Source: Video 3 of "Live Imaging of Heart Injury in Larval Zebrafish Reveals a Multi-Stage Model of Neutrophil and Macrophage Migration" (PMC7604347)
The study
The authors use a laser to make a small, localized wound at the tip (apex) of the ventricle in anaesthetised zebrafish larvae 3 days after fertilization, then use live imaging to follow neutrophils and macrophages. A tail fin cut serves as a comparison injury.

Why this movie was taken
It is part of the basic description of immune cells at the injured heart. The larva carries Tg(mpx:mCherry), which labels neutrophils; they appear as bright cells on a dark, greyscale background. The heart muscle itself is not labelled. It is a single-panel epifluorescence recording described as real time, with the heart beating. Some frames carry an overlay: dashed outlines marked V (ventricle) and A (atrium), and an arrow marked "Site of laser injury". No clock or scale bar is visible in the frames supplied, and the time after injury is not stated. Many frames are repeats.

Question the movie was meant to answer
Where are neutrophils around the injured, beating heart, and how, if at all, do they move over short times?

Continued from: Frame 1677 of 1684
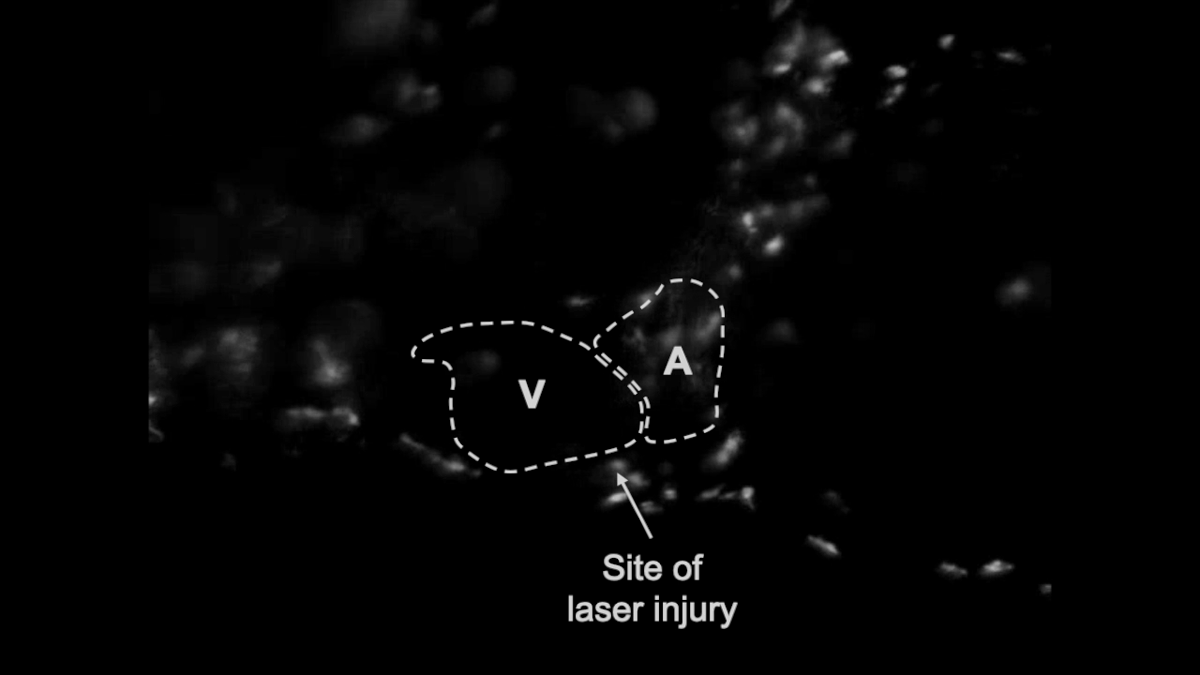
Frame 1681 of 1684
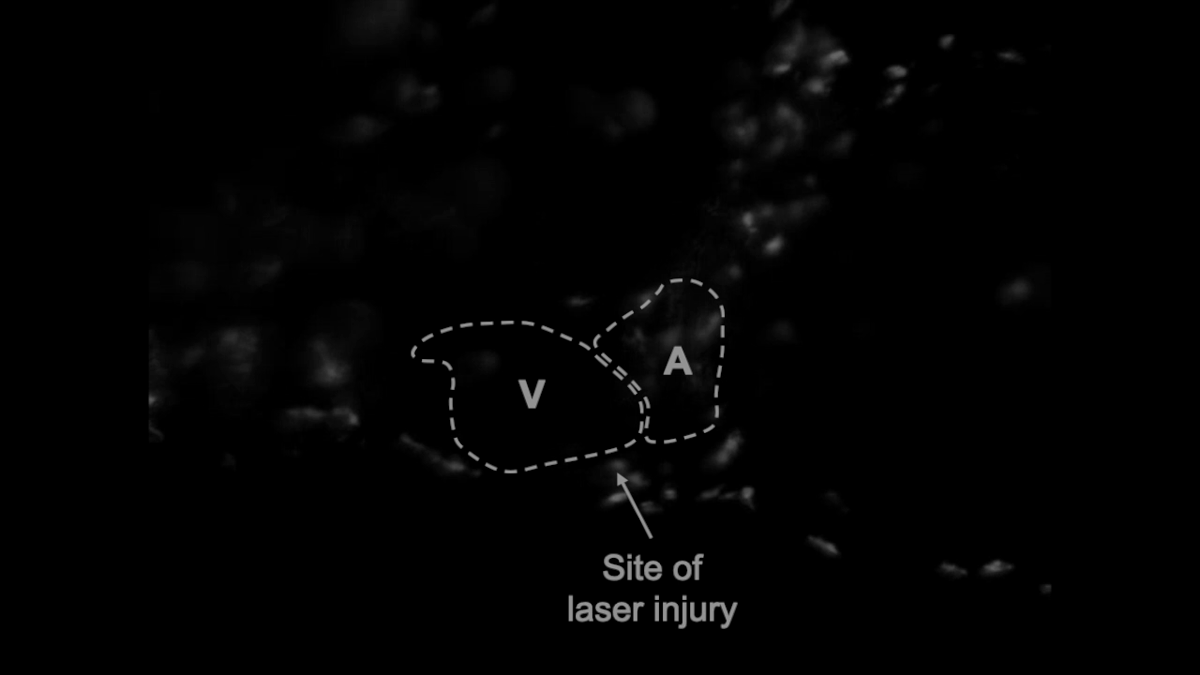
The neutrophils do nothing new as the movie ends: every mpx:mCherry cell keeps its place and outline, including the thin cell just above the dorsal ventricle and the cells outside the wound. All of them dim together with the drawn outlines and label, so this is a closing fade, not reporter loss, bleaching or neutrophils leaving. The interval does not show that either traveller has settled at the wound.

Overall, at 24 hours after injury this movie shows two behaviours: neutrophils that stay clustered outside the wound, and a few that travel around the ventricle in one direction, one very probably completing a lap in about seventy beats and another retracing its path. A regular heartbeat throughout, and stationary neutrophils that barely change shape, fit the stated real time. The travellers are then far too fast for ordinary crawling and are probably swept by the beating wall and pericardial fluid, perhaps with brief adhesion and release. Attraction between neutrophils is possible but not needed. Testing this would need labelled myocardium and pericardium and an uninjured heart for comparison.

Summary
At 24 hours after injury, the beating heart sits among scattered mpx:mCherry neutrophils. Several stay clustered outside the ventricular wound throughout, while a few circulate around the ventricle. Each beat flings these travellers forward and back by several cell widths (frames 94–121 onward), and beneath that swing they advance about half a cell width to one cell width per beat. The indicated neutrophil leaves an anchored ventral cell (121–333), reaches the wound, stays about ten beats and passes it (333–545), then climbs the atrioventricular border (545–757). A second neutrophil climbs that border ahead of it (121–545) and waits just outside the junction (545–850). The first catches it there, and both move toward the outflow end (757–967). They round the front of the ventricle (1073–1285) and run ventrally toward the wound (1285–1497), which they begin to pass again (1497–1677). One lap takes about seventy beats, roughly half a minute if the heart beats twice a second. In other wounds, damage signals guide crawling neutrophils; here the speed points instead to sweeping by the wall and pericardial fluid.

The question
The movie answers where neutrophils are and largely how they move. They lie outside the wound, over or beside the atrium, in tissue dorsal to it and along the probable ventral surface, with few over the ventricle. Most hold position. Two circulate in the same direction, the second reaching the same points about six to eight beats after the first (1073–1677). The heart beats once every 15 to 16 frames, the same spacing as in the paper's own real-time heart movie, and stationary neutrophils barely change shape, so real-time playback is well supported and crawling alone is too slow. Identity is probable rather than certain where the primary dims at the wound (460–520) and where the pair overlaps (860–940). Recruitment is unproven, because no traveller is seen to stop at the wound and there is no uninjured view.

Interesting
Travel around the ventricle is one-way: ventral margin, wound, atrioventricular border, junction, dorsal side, outflow end, ventral margin. I am confident of the shared path and fairly confident of a full lap. A beat-driven pericardial current could impose it; in zebrafish, free proepicardial clusters also move in the pericardial space (PMC4048602). Inert beads there, and briefly stopping the heart, would test it.

The second neutrophil barely moves for some twenty beats, then leaves when the first reaches it (545–945). Contact could free a weakly attached cell, or a signal could activate it. Leukotriene B4 is less obvious, because its synthesis is favoured in clustered wound neutrophils (PMC7372224). Only one encounter is seen, so this is a guess; counting departures with and without encounters, and blocking leukotriene B4 signalling, would help.

Neutrophils beside the wound stay while others pass it, and a third leaves the atrium's edge late (1497–1677). The stationary cells could be retained by the injury or be residents of the body wall. Photoconverting each group, with uninjured controls, would show whether cells exchange between them.

